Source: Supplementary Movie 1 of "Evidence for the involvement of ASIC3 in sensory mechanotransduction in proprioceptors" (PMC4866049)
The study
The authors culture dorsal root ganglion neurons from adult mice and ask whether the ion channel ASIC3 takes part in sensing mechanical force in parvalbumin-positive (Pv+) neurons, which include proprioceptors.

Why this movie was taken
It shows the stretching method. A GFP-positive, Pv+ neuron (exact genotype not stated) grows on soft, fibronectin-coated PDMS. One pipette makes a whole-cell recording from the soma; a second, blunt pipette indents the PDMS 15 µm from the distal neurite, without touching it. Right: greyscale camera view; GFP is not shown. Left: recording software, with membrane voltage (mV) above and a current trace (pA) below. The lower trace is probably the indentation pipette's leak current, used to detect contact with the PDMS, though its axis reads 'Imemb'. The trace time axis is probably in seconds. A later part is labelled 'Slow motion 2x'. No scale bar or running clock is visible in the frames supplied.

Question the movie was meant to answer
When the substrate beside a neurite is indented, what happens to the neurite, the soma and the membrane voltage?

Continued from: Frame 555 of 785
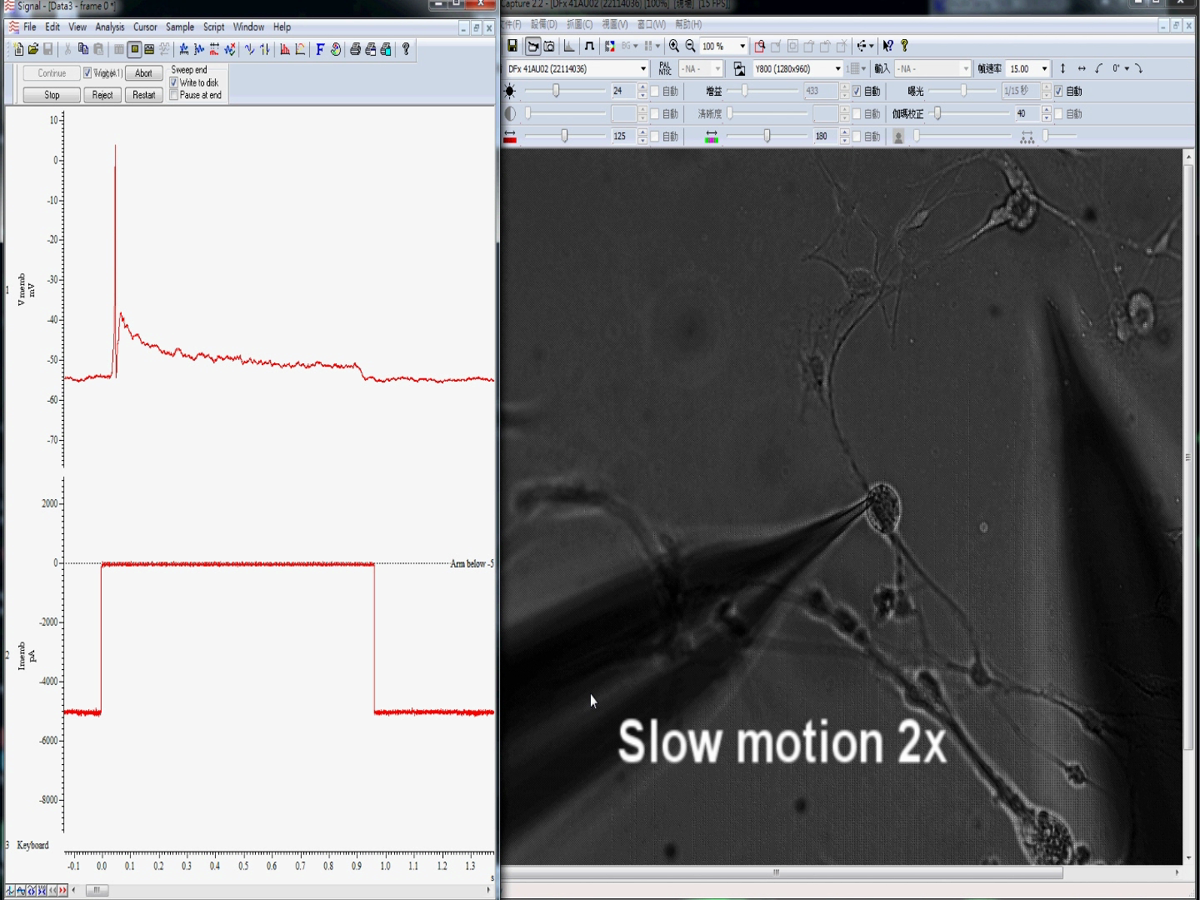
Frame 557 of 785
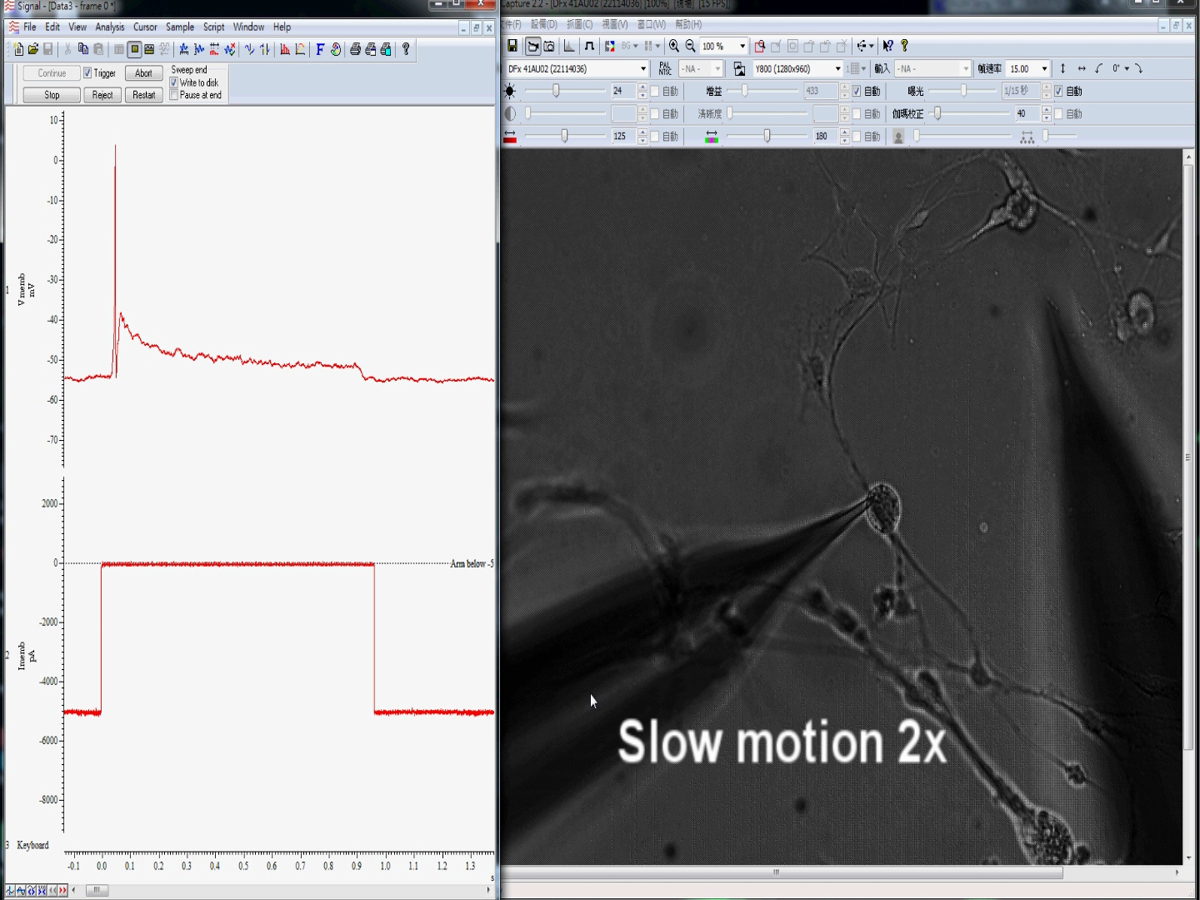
The neuron does not visibly change and shows no sign of loading. Its soma, the curved far-side neurite and the branch point of the longer neurite keep both position and focus. Since the dip in the PDMS earlier carried these structures below focus, their sharpness is probably a better sign than lateral position that the substrate has not yet sunk.

The software label now reads clearly "Trigger", completing the blended change in the last note. This label also alternated with "Wait (A1)" at the movie's opening without any response, so it does not show that contact has started a sweep; the stored −54 mV trial is still on screen and no live voltage is visible. The camera settings read 15 frames per second with an exposure of about 1/15 s. One exposure, about 67 ms, would therefore outlast the roughly 55 ms from contact to spike, so the neurite's first stretch and the spike could fall within a single image, however slowly it is replayed.

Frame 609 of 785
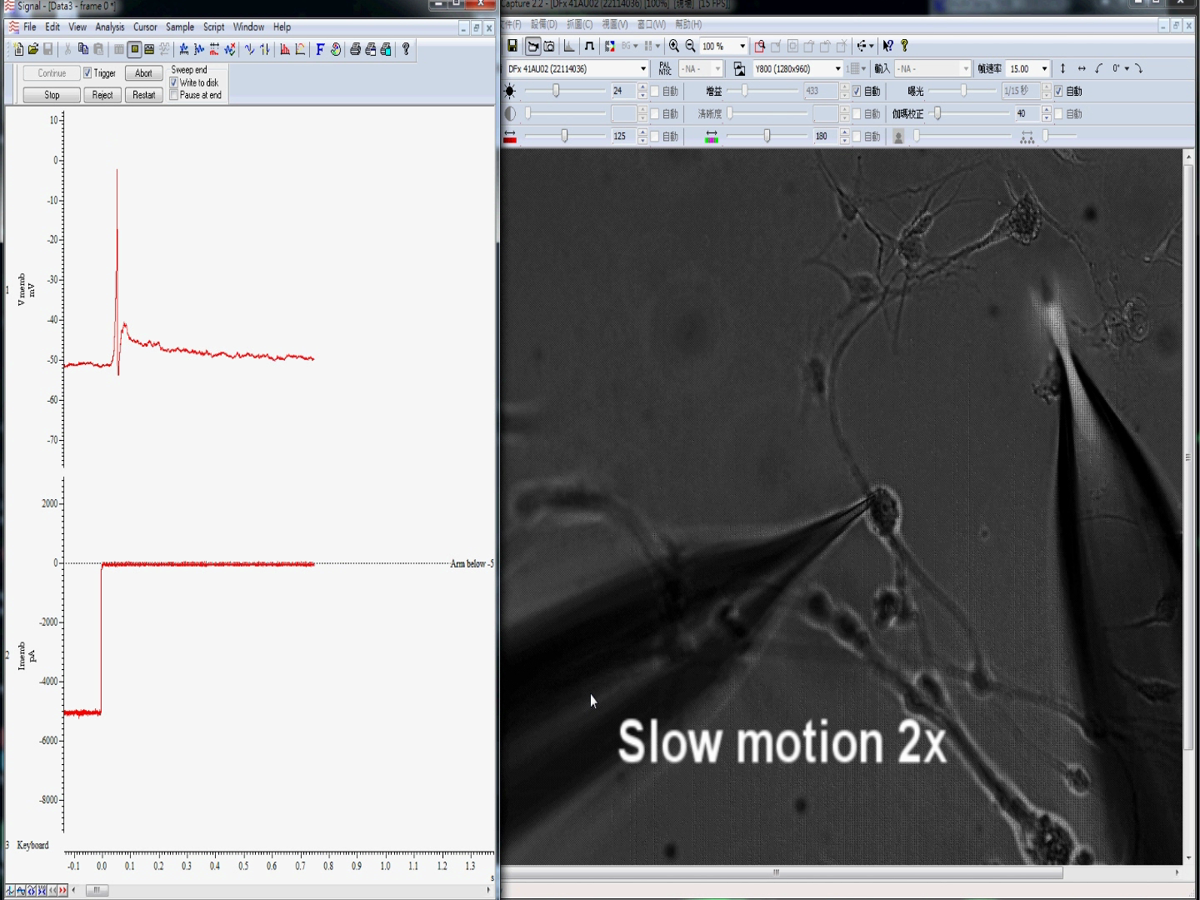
The neuron again goes from rest to its partly adapted, depolarized state under stretch. The −51 mV rest, −2 mV spike and creep to about −49.5 mV at 0.75 s identify the same replayed trial, not independent evidence.

With the spike drawn, the soma and neurites are still sharp and unmoved. Both panels then stay frozen before jumping together to full indentation, so the screen capture probably stalled. The rebound and most of the adaptation have no matching images.

At full load, the longer neurite and the soma's rim lose sharpness, and a small spot on the open PDMS between soma and pipette reverses contrast. Because the bare surface changes too, it is probably sinking and carrying the cells with it, rather than the cells contracting. The culture also shifts sideways by about a tenth of a soma length, the soma by about half that, so the substrate probably slides a little under a soma held by the recording pipette. Stretch-gated channels could thus be loaded along the neurites and at the soma; ASIC3's share remains untested.

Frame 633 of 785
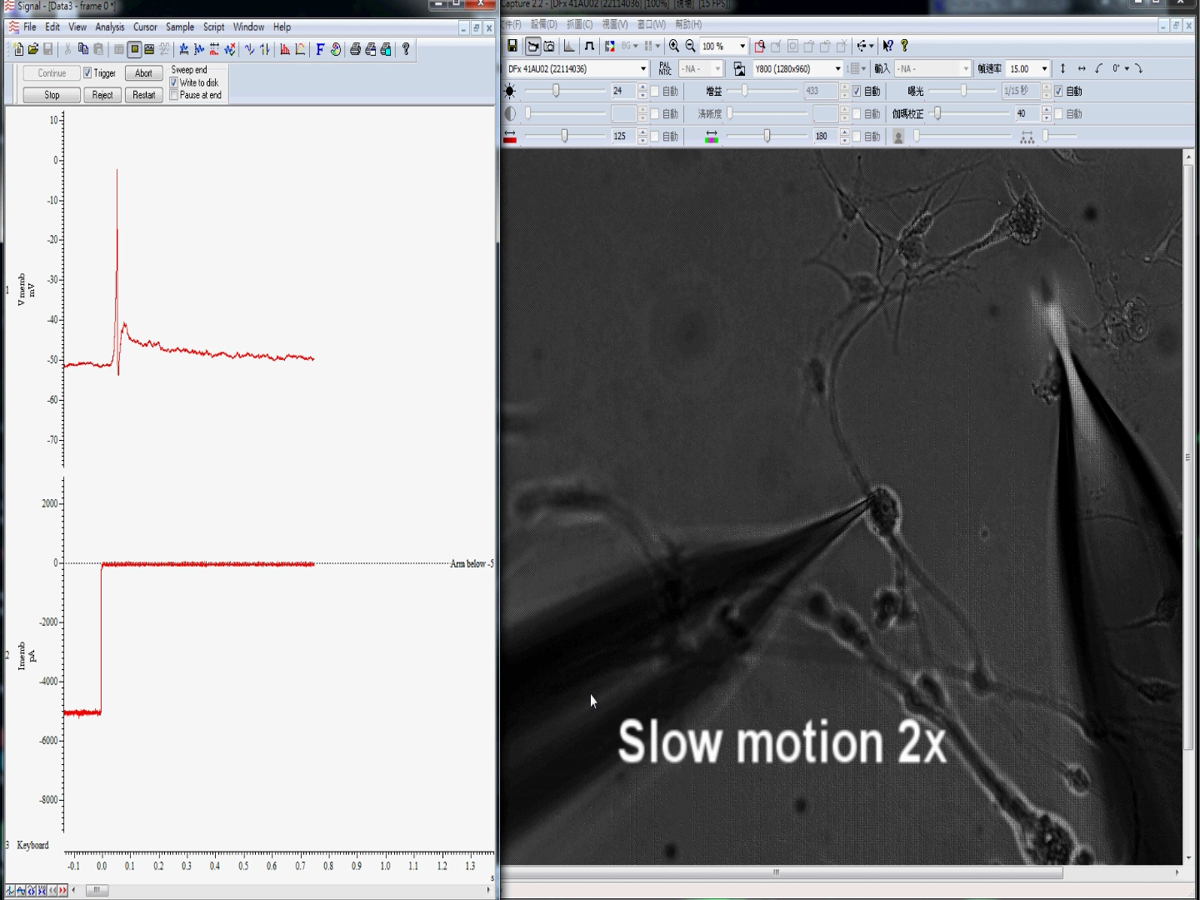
The neuron shows no new change: it remains stretched and only slightly depolarized. The sunken soma rim, the softened longer neurite and its branch point, and the cell drawn toward the tip all hold the places and focus they had at full load. The sweep still ends near −49 mV at 0.75 s with no redraw, so this may be another capture stall and cannot tell us whether the PDMS or its adhesions creep.

At that endpoint about 2 mV remains of a rebound that peaked about 10 mV above rest. This recording is of voltage, so that ratio need not equal the fraction of stretch-gated current remaining: potassium conductance may hide some of it. The rebound to −41 mV drew no second spike, probably because sodium channels were still partly inactivated. In intact muscle, many spindle afferents keep firing during held stretch; this neuron lacks its spindle, which may contribute to its single-spike response.

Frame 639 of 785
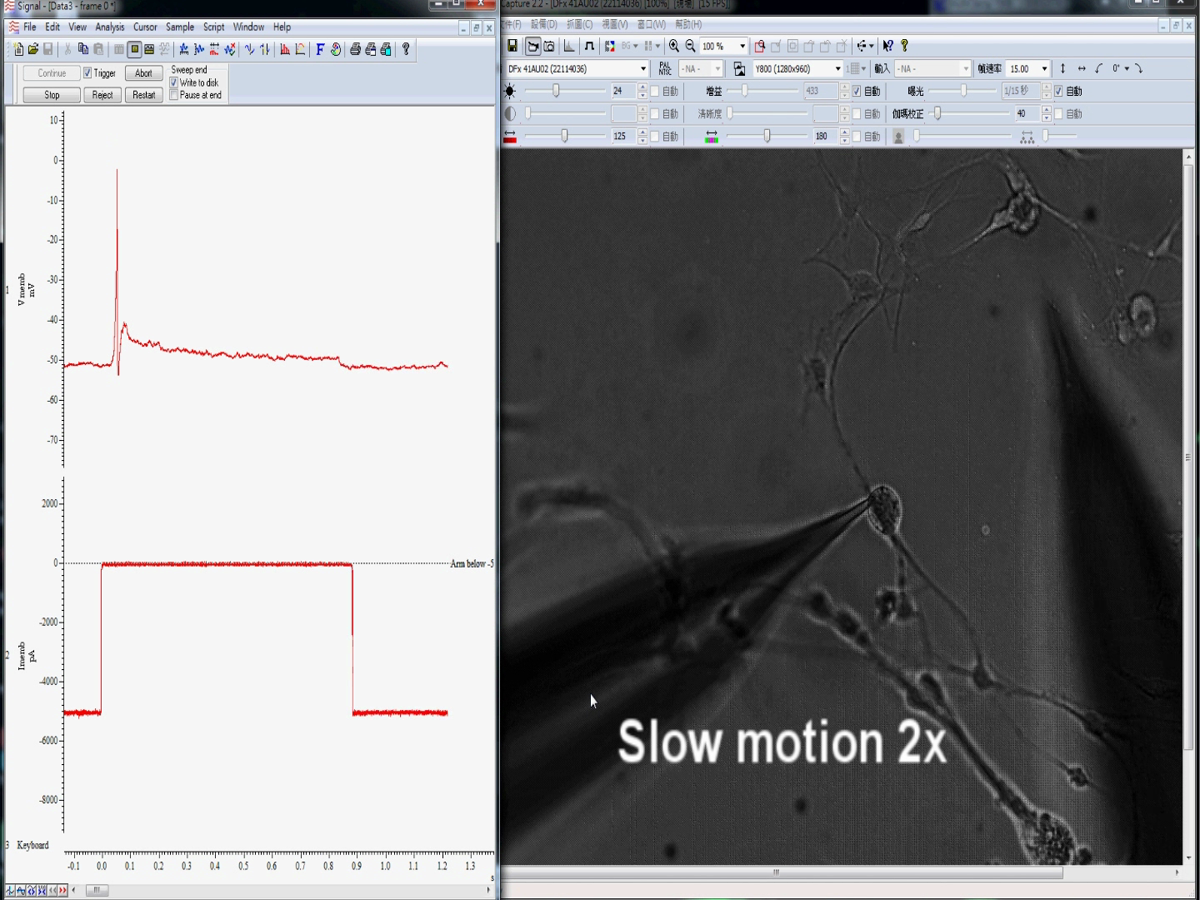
The neuron is unloaded and returns to rest, again in the same replayed trial. As the pipette lifts, the bare-PDMS spot regains its bright centre, the soma rim and neurites sharpen, and the round neighbouring cell shifts back away from the tip, so recoiling PDMS probably carries them all upward. The voltage drops from about −49.5 to −52 mV, beginning roughly 50 ms before contact is lost, consistent with stretch-gated channels closing as tension eases.

From its branch point to the next distal swelling, the longer neurite keeps nearly the same projected length through release. Stretch of the visible neurites is therefore not resolved: in-plane strain here is below what the image can show. Tilt, or strain in the hidden distal part, could still load channels.

Image and trace jump together from 0.75 to about 1.2 s through a blended frame, so recoil speed cannot be judged.

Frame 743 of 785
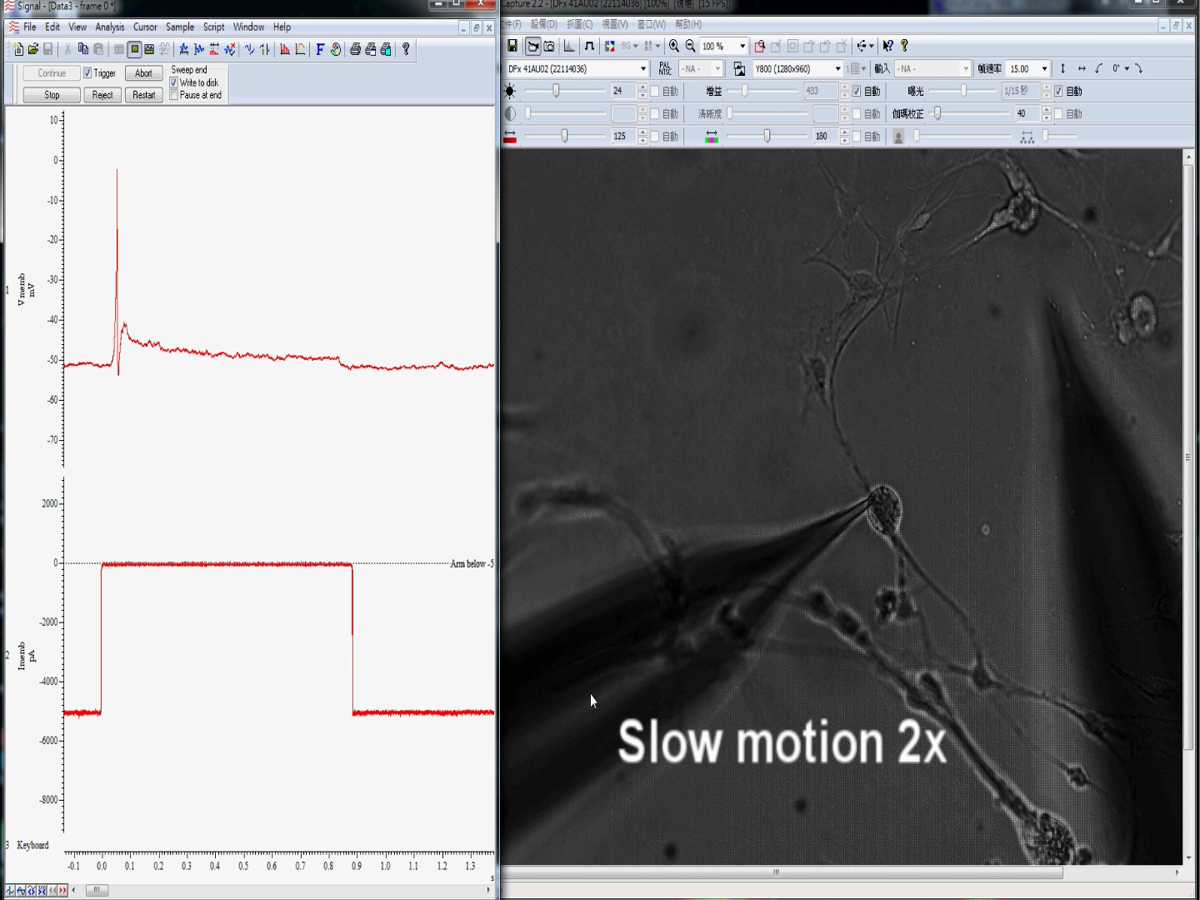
The neuron stays at rest after release, still within the same replayed trial. Its membrane remains near −51 to −52 mV as the sweep completes to about 1.4 s, with no second spike. Any afterhyperpolarization is no more than about 1 mV, barely above the baseline wobble. Stretch-gated channels have therefore probably closed, or carry too little current to shift the voltage visibly, and potassium conductance left over from the spike has little net effect.

The soma, the longer neurite's branch point and the neighbouring cells hold their recovered positions and focus, so the attachments to the PDMS look intact. The screen was captured only about once or twice a second, but a fresh camera image comes at the end of the interval, about two seconds after contact was lost by the sweep's own clock. Between the first image after release and this one, everything attached to the PDMS settles by no more than about 1% of a soma length, so there is no large creep or delayed retraction on that time scale. The voltage record stops earlier, about half a second after release. ASIC3's role remains untested in this movie.

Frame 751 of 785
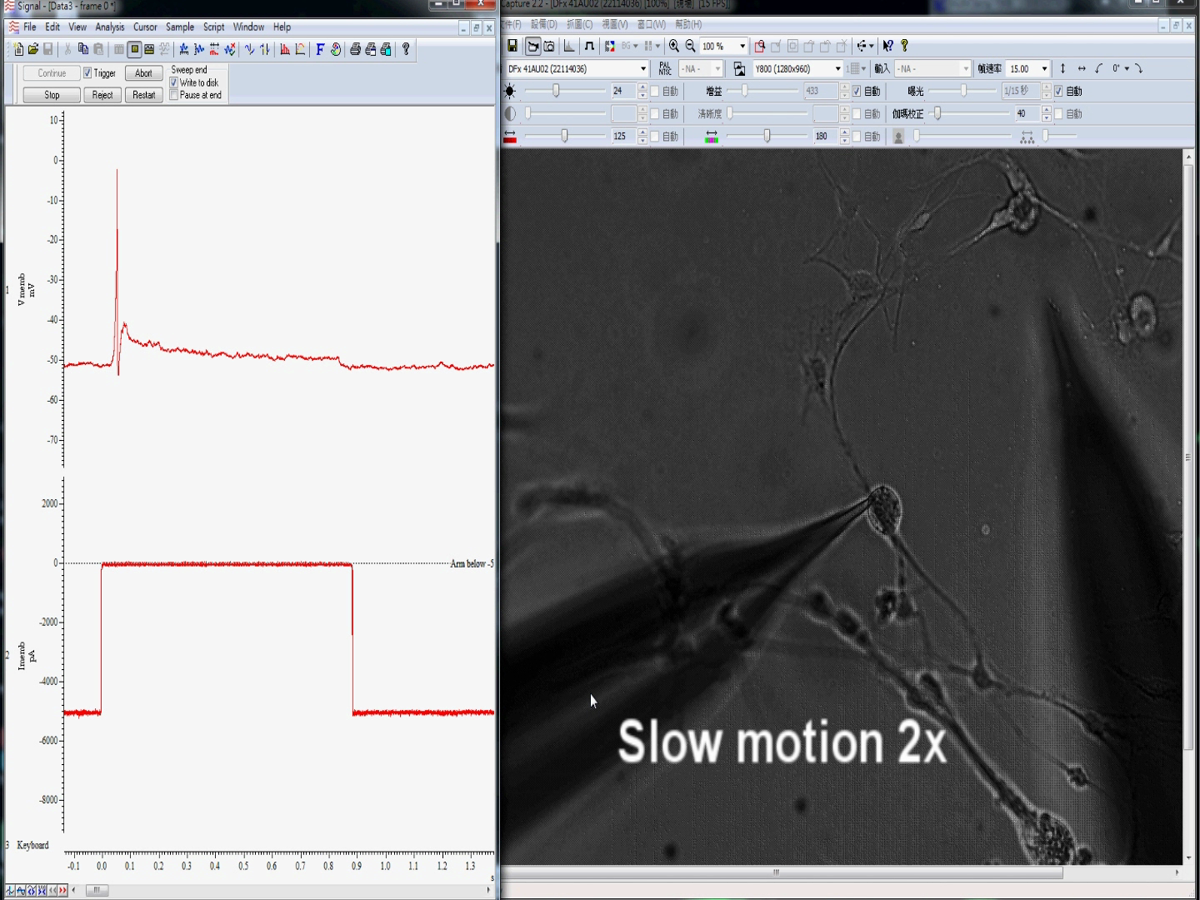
The neuron does not visibly change: it stays mechanically unloaded, with the soma, the curved far-side neurite and the branch point of the longer neurite keeping their recovered positions and focus. The indenting pipette shows no clear new approach, and the PDMS beside it shows no renewed sinking, so there is no sign of a second stretch that could reopen mechanically gated channels.

The voltage sweep already ended at about 1.4 s near −51 to −52 mV and is not redrawn. The still image therefore adds a little support for mechanical recovery but says nothing about whether the neuron is now silent or firing. Within the recorded sweep, the response was confined to the loading period: one spike soon after contact, then a decaying depolarization that ended with unloading. Deciding whether ASIC3 carries any of that current would need a comparison with neurons in which it is absent or blocked.

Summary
This Pv+ sensory neuron turned deformation of its soft substrate into depolarization and one spike. Fibronectin probably couples it to the PDMS through integrins, so indentation can load its membrane and cytoskeleton without direct touch. The movie shows two recorded trials; later passes replay the second at half speed.

In the stored trial, timed from contact, the neuron spiked from −54 to +4 mV at about 50 ms; depolarization decayed from −38 mV and began its final fall at 0.90 s, before contact was lost at 0.96 s. In the filmed trial, it spiked from −51 to −2 mV at 55 ms, rebounded to −41 mV and adapted to about −49.5 mV by 0.75 s. The voltage began to drop at about 0.84 s, contact ended at 0.88 to 0.89 s, and rest returned near −51 to −52 mV. In both trials the membrane stayed flat for roughly 40 ms after contact. Stretch-gated inward current triggering sodium channels, then inactivation and potassium current, probably explains this. The PDMS sank and recoiled, with no visible neurite breakage.

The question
Partly answered. The voltage result is clear: contact is followed by one spike and an adapting depolarization that ends with unloading (frames 1, 105–139; replays 325–355 and 609–639).

The neurite result is less clear. At indentation, neighbouring cells converge on the tip, while the rest of the culture shifts together by about a tenth of a soma length and partly leaves focus; the soma, held by the recording pipette, moves about half as far (1 versus 125). Shape and focus then recover, but the culture ends about 6% of a soma length from where it began and the soma about 3%, probably a slip of the dish (1 versus 751). Actual neurite lengthening is not resolved. The tip lies nearer the network at the curved neurite's end than the longer neurite, so the loaded neurite is uncertain. The screen was captured only once or twice a second, which prevents exact matching of movement to voltage; slow motion adds no images. ASIC3 is not tested.

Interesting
1. The neuron's residual depolarization starts to fall about 50–60 ms before contact is lost in both trials. A slowly adapting stretch-gated current may close as tension eases. Moderately sure; test with voltage clamp during graded withdrawal, with and without ASIC3 or Piezo2.

2. The soma and bare PDMS appear to sink together (609–639), and the substrate slides slightly under the held soma, so channels at the soma may contribute. Fairly sure of the movement, unsure of its electrical effect: with this method, neurite-free DRG neurons changed by less than 10 mV even when indented within 30 µm [PMC2627935]. Track beads in the PDMS in three dimensions, indent at varied distances, and repeat with Pv+ somata lacking neurites.

3. The neuron rebounds about 10 mV above rest after its spike without firing again, whereas mouse spindle afferents can fire through held stretch [PMC3380032]. Sodium-channel inactivation, potassium current or loss of the spindle could limit it. The single spike is clear in both trials; the cause is a guess. Compare with current injection, use TTX (checking for resistant sodium current) to expose the receptor potential, and block potassium channels.

